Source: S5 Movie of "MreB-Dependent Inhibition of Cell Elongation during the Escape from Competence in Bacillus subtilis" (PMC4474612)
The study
The authors work on the rod-shaped bacterium Bacillus subtilis. They ask whether MreB, an actin-like protein involved in building the side walls of growing cells, has a role in genetic competence, a stationary-phase state in which some cells can take up DNA.

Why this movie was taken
It is a control on the mreB deletion mutant used in the study. The magnesium level of the medium is known to influence the phenotype of such mutants. Strain NC161 (mreB deleted, also carrying a ComK-GFP fusion as a competence marker) was filmed from an exponential-phase culture in conventional competence medium (5 mM magnesium), in a microfluidic chamber at 37°C under continuous medium flow. Single grey panel, bright field; no fluorescence is shown. The caption says one image every 5 s for 1 h 20 min, but the file has 480 frames, so the real interval per frame is uncertain. No clock or scale bar is visible in the two frames checked. A companion movie uses 25 mM magnesium.

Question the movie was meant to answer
How do cells lacking mreB behave over time in this medium, in growth, division and shape?

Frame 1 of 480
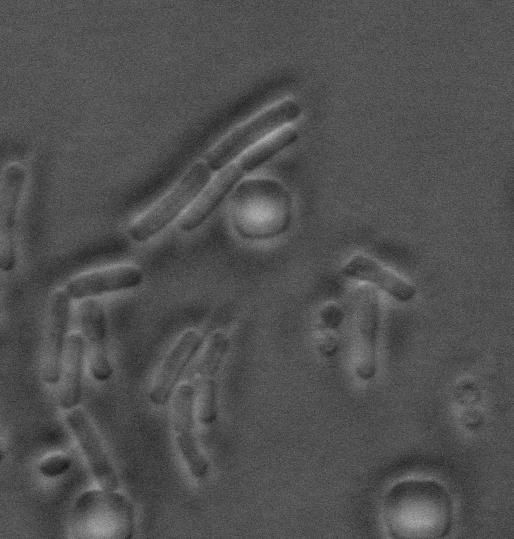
These Bacillus subtilis cells are exponential-phase rods building a peptidoglycan wall against strong turgor. In wild-type cells, MreB filaments lie under the membrane and move around the circumference with the wall-synthesis enzymes, keeping the side wall elongating at constant width, while the FtsZ-based machinery builds the septa. This strain lacks MreB but should still have its relatives Mbl and MreBH, which partly cover for it. In other work, mreB mutants without added magnesium widen, bulge and lyse, whereas 5 to 25 mM keeps them rod-shaped, apparently by restraining wall-cutting hydrolases (PMC8782873). The movie tests whether 5 mM is enough here for them to elongate, divide and hold shape. ComK-GFP is not imaged, so competence cannot be read.

At the start, the mutants are still recognisably rods, mostly with even width and rounded poles. One is an exception: the tilted rod above the upright one has a broad, angular end instead of a rounded pole, which may be a local shape defect. Several cells are joined end to end, including both upper chains, so division was under way before filming. Some curve gently, from uneven side-wall growth or simply confinement. The large, similar-sized round bodies are probably chamber pillars rather than swollen cells. The small, rounded bodies could be debris or remains of dead cells; one frame cannot tell.

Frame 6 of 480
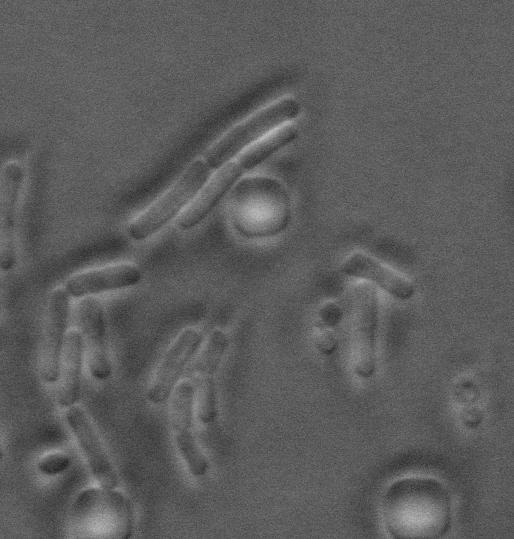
The mutants show no measurable growth, division or shape change over this interval, which is too short to say they have stopped. Depending on the true frame spacing, only about 25 to 50 s has passed. A rod doubling in, say, 40 min would lengthen by just 1 to 2%, which is lost in the slight shift of the whole field, pillars included.

The absence of sudden events tells us more. When turgor bursts a weakened wall, a cell typically loses its contents and contrast within seconds, yet every rod here keeps its outline and contrast, so the walls are holding for now without MreB. The joined cells in the upper chains stay attached at their septa, with no sign of daughter separation. The rods also keep their places under the flow, so later changes in length or width can be followed cell by cell.

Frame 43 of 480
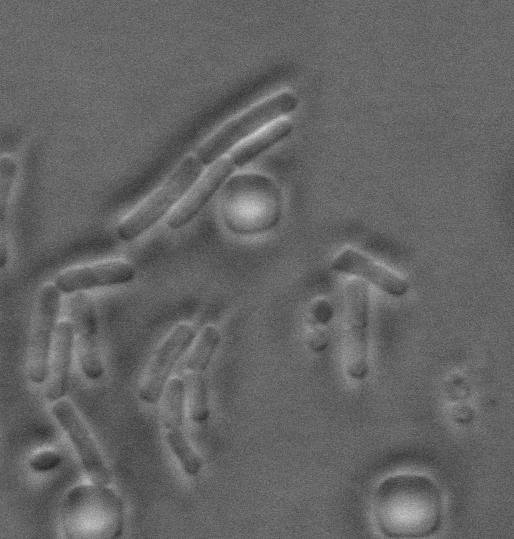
The mutants are elongating without MreB. Measured against the pillars, which keep their spacing, both upper chains lengthen by roughly 5 to 7%, and several separate rods, including the upright one beside the small round bodies, gain a similar amount. Depending on the true frame interval, this took about 3 or 6 min, so length would double in very roughly 35 or 70 min; with so small a gain, that is only an estimate.

Cell width shows no clear increase, so new wall is still going mainly into length. Mbl, and perhaps MreBH, probably keep enough side-wall synthesis running, with 5 mM magnesium possibly helping, though this movie cannot separate their contributions.

Division may already be under way in single rods: the upright one carries a faint transverse line near midcell, possibly an early septum, but no cell has visibly divided. Existing junctions hold; those in the lower central group look sharper, but slight focus change could explain that. No rod lyses, and the angular end of the tilted rod keeps its shape. The small round bodies do not elongate, consistent with debris or dead remains.

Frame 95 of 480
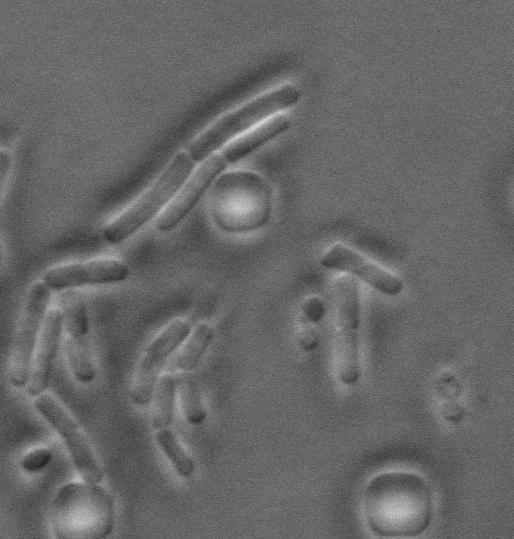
The mutants keep elongating and now show clearer signs of dividing, so losing MreB has not stopped wall growth, and the cell-division machinery appears to work. Relative to the pillars, the longer upper chain gains about 8%, and its shorter neighbour and the upright rod about 6 to 9%. Over roughly 4 or 9 min, this fits the earlier doubling estimate.

The upright rod's faint midcell line strengthens, so it is probably a septum being built by the FtsZ-led machinery, although focus may contribute to its visibility. The curved rod touching the lower-left pillar also gains a transverse mark near midcell, where it begins to bend slightly, probably a second septum. In the lower central group, the boundary between the two end-to-end cells sharpens and their facing poles become more distinct, consistent with autolysins beginning to split an existing septum; the daughters still lie pole to pole.

Width shows no clear increase, the tilted rod's angular end does not swell visibly, and no cell lyses. The remaining relatives, probably mainly Mbl, are still supporting rod-like growth at 5 mM magnesium.

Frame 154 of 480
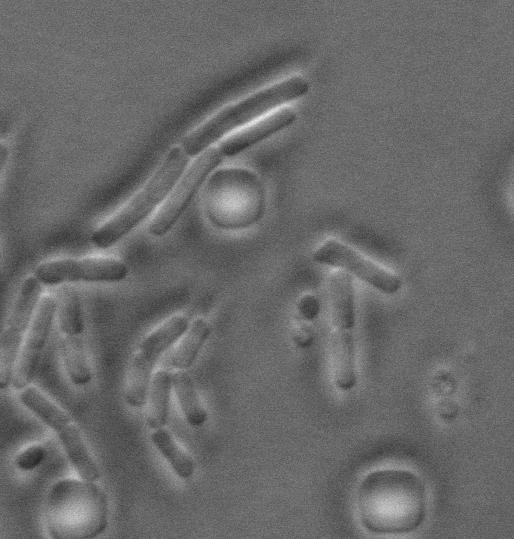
The mutants keep elongating at about the same pace, and division is spreading to more cells. Relative to the pillars, both upper chains and most measurable rods gain about 9 to 11% in roughly 5 or 10 min, so wall synthesis is not slowing without MreB.

The septum of the curved rod touching the lower-left pillar sharpens, and its two halves now meet at a distinct angle. The upright rod's midcell line turns into a strong, lasting boundary, which favours a septum over a focus effect. In the left group, the inner of the two parallel rods gains a clear midcell notch, and the leftmost rod shows a fainter one, though that cell is less sharply focused. The daughters of these divisions remain attached, as expected when septa close before autolysins split them.

Growth also pushes crowded cells outward, including those in the left group. No rod visibly widens or lyses, so the remaining relatives, probably mainly Mbl, still direct growth lengthwise at 5 mM magnesium.

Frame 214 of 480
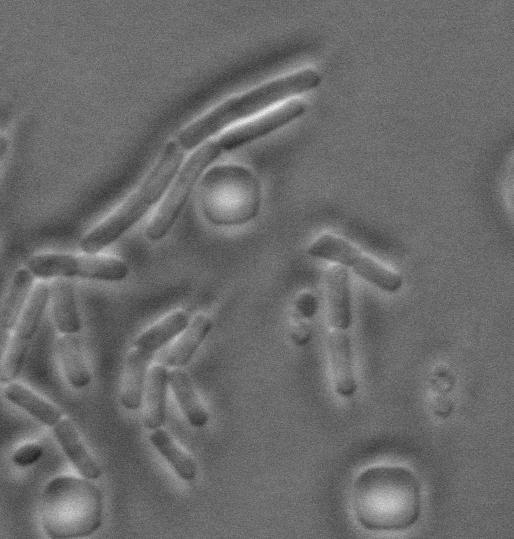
The mutants keep putting new wall into length, and several are moving from septum formation to daughter-pole formation. Relative to the pillars, both upper chains and the upright rod gain about 10 to 12% over roughly 5 or 10 min, much like the last interval, so growth without MreB is not faltering.

The curved rod by the lower-left pillar now has a deep notch and kink at its midcell line, with two distinct facing poles. This confirms a septum, which autolysins are probably splitting from the edge inward. Two more cells begin to divide. The tilted rod above the upright one gains a midcell indentation, separating its angular half from a regular, round-ended half. The lower cell of the longer upper chain gains a transverse step near its middle, probably a young septum. The upright rod's septum sharpens too, but its halves remain in line.

The upper chain's lower end advances against the horizontal pair, showing elongation working against crowding. No rod clearly widens further or lyses, so the remaining relatives still suffice at 5 mM magnesium.

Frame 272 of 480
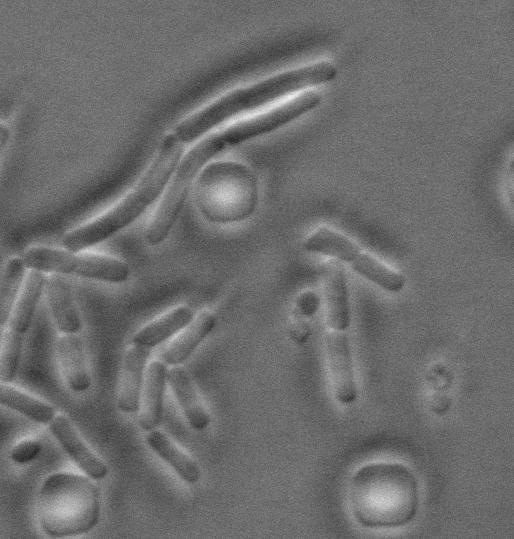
The mutants keep elongating at a steady rate and complete more septa, so neither growth nor division is faltering without MreB. Relative to the pillars, both upper chains gain about 10% and the upright rod 8 to 9% in roughly 5 or 10 min, close to earlier intervals.

The tilted rod's midcell indentation deepens into a distinct junction with facing poles, so its septum has probably closed and the angular half is now a separate daughter. The boundary in the left-hand rod also sharpens. The two daughters beside the lower-left pillar have rounder facing poles but still touch, so autolytic separation continues without full release.

The upper chains' long cells, which had grown well past the length of the divided rods, now begin to divide as well. In the longer chain, the lower cell's step sharpens into a notch on both sides and a new notch appears midway along the upper cell, consistent with late septa. As this chain lengthens, its lower end slides along the horizontal pair. Width stays fairly even, with no lysis.

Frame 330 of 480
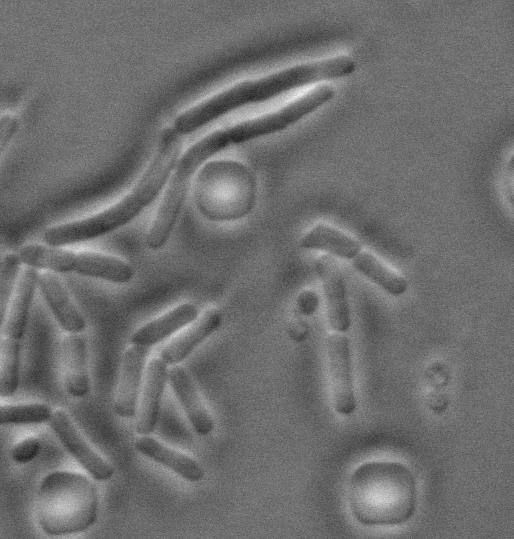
The mutants keep elongating, and that growth now pries apart and swings the cells it has divided. Relative to the pillars, the upper chains and the upright rod gain roughly 7 to 11% in about 5 or 10 min, so growth is still not faltering without MreB.

Beside the lower-left pillar, one daughter pivots at its pole contact until the pair is sharply bent. The left-hand pair lengthens down toward it, so a push from that pair is the likely cause. The hanging rod's halves also kink at their junction, with clearer facing poles, consistent with autolysins opening the septum until little wall joins them. In the lower central group, the end rod swings beneath its neighbour's advancing pole. None of these partners visibly drifts away.

Both notches in the longer upper chain deepen, and both cells of the shorter chain now acquire a boundary of their own, so all four of these long cells are probably dividing. No cell lyses, although the angular daughter of the tilted rod remains broader than its sister.

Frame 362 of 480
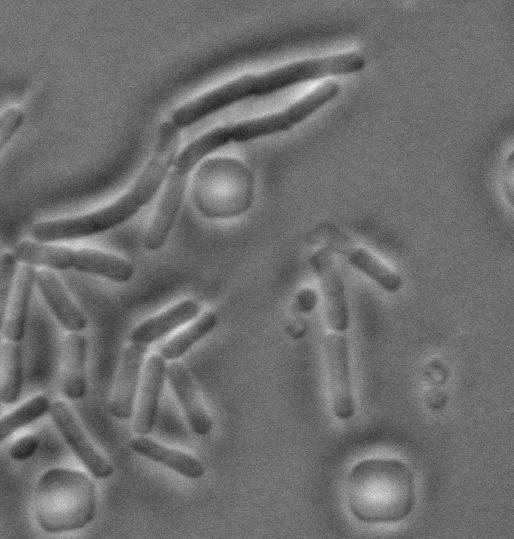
One mutant cell lyses, the first death in this movie. The angular daughter of the tilted pair keeps its full contrast up to frame 351, then is reduced to a faint, crumpled remnant in the very next frame, so it empties within about 5 or 10 s. Such speed suggests turgor bursting a failed wall, with contents escaping. This half has been angular since the first frame and is about 20 to 30% broader than its sister shortly before it bursts, so a long-standing local wall defect is a plausible cause. Without MreB, poorly controlled hydrolases or synthesis could produce one, though the image cannot identify it. The growing pole of the upright pair also lies against this cell, so pressure from it may have contributed. Its sister stays intact, so the septum between them had sealed.

The other cells survive and grow: the longer upper chain gains about 6 to 7% in roughly 3 or 5 min, matching the earlier pace. Notches and kinks sharpen further within both upper chains. At 5 mM magnesium, then, the mutant wall supports growth and division, but not reliably in every cell.

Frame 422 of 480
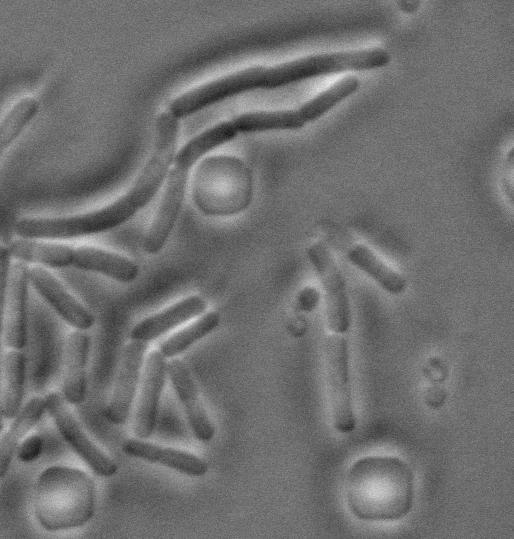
The surviving mutants keep elongating and begin a second round of division, and no further lysis occurs, so the one death has not spread. Relative to the pillars, both upper chains and the upright pair's lower cell gain roughly 10 to 13% in about 5 or 10 min, at least matching the earlier pace. The lysed cell's sister lengthens by a similar amount, showing that its septum became a pole able to withstand turgor, while the dead cell remains only a faint shell.

New midcell boundaries appear in cells born of earlier divisions: in both halves of the upright pair, in the lower half of the hanging pair, and in two cells of the lower central group, whose end rod is already constricting. Both kinks in the shorter upper chain deepen into a zigzag of straight cells, and both halves of the longer chain keep their notches, so division there was late rather than blocked.

By the lower-left pillar, the pivoting daughter swings more steeply as the pair above pushes down. It also pales, but its outline stays intact, so tilt or focus is likelier than lysis. Widths stay fairly even, suggesting that wall failure is sporadic at 5 mM magnesium.

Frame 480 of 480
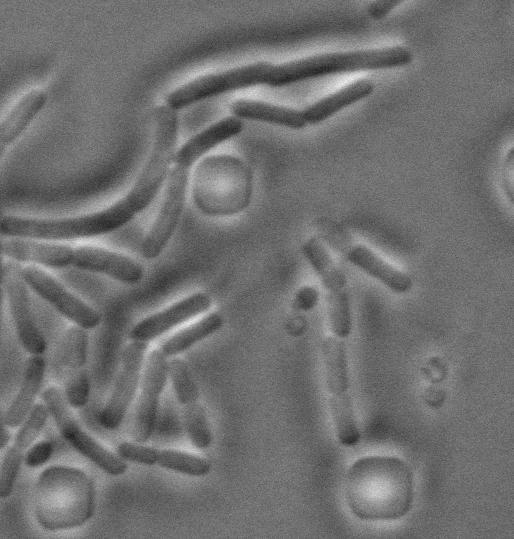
The mutants continue their second round of division and begin to release daughters. In the shorter upper chain, the junction nearest the pillar, present since filming began, opens early on. The facing poles slip past each other and then stand clearly apart, so autolysins have probably cut the last shared wall there. The end rod of the lower central group, near the lower-left pillar, deepens its constriction into two facing poles. The boundaries in its neighbour above and in both halves of the upright pair sharpen, and the hanging pair's lower half narrows at its new septum.

The upper chains' measurable cells lengthen by about 10% in roughly 5 or 10 min, as before. At the far left, the stacked pair buckles at its junction, probably because growth compresses it against neighbours.

No further cell clearly lyses. The longer chain's halves stay joined at their notches, so separation lags behind septation there. In this field, cells without MreB sustain growth, division and rod shape at 5 mM magnesium, with one lysis; Mbl and MreBH probably support them, but this movie cannot test that.

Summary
These mreB-deleted cells still built wall mainly into length and divided by septation. Probably Mbl, perhaps with MreBH, guides side-wall synthesis in MreB's absence, while FtsZ-led machinery builds septa and autolysins split them; none of these proteins is imaged. The movie lasts 40 min at 5 s per frame or 80 min at 10 s (times below give both). The longer upper chain and the upright rod's lineage slightly more than doubled in length, so doubling took roughly 35 or 70 min (about 400 frames), without obvious slowing or widening. The 25 mM companion movie, whose frame count roughly fits its stated 5 s, needs a similar number of frames per doubling, so 5 s is likelier here unless magnesium changes the rate. Probable septa strengthened by frame 95 (8/16 min), and more cells, including half of the longer upper chain, were dividing by frame 214 (18/36 min). Growth then pivoted attached daughters, clearly by frame 330 (28/55 min). One cell lysed between frames 351 and 352 (29/59 min), within 5 or 10 s, while its sister survived and grew. By frame 422 (35/70 min) some daughters were dividing again, and by frame 450 the shorter upper chain had opened at one junction.

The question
The movie answers this partly. In this field at 5 mM magnesium, cells lacking mreB elongate steadily (frames 1 to 480), divide (95 to 330) and begin a second round (422). They stay rod-shaped with fairly even width, though some bend or kink, and one cell, angular from the first frame, lyses (352). The defect seen is therefore occasional wall failure, not general loss of growth or shape. Published work reports rod shape and no lysis at 5 to 25 mM added magnesium (PMC8782873), so this single lysis is an exception whose frequency one field cannot give. The movie cannot show whether any of this differs from wild type. The companion shows similar growth and no evident lysis at 25 mM, but with too few cells to show a magnesium effect. Neither says anything about competence, because ComK-GFP is not shown.

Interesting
1. One daughter lyses while its sister keeps growing (352 to 480). The septum had sealed, and the lysed half had been angular since frame 1 and was about 20 to 30% broader than its sister, so the weakness was probably local and long-standing. I am confident of the lysis, not of its cause; a neighbour's pole also lay against it. Propidium iodide with labelled wall synthesis, at several magnesium levels and with autolysin genes deleted, would test it.

2. Cells divide at very different lengths. The upright rod has a probable septum by frame 95, whereas the longer chain's cells show one only around frame 214 (lower cell) and frame 272 (upper cell), when they are roughly 1.3 to 1.6 times as long. Septation was late there, or faint early septa were hidden by weak contrast; I am moderately sure. FtsZ, membrane and DNA labels, compared with wild type, would separate these.

3. The longer chain's lower half becomes strongly curved as it grows against the horizontal pair (214 to 480), with smooth bending as well as a notch at its septum. Obstructed growth could simply bend it, or uneven wall insertion could fix the curve. The bending is clear, its cause uncertain. Freeing such cells and watching whether they straighten, beside wild type, would distinguish elastic bending from curved growth.

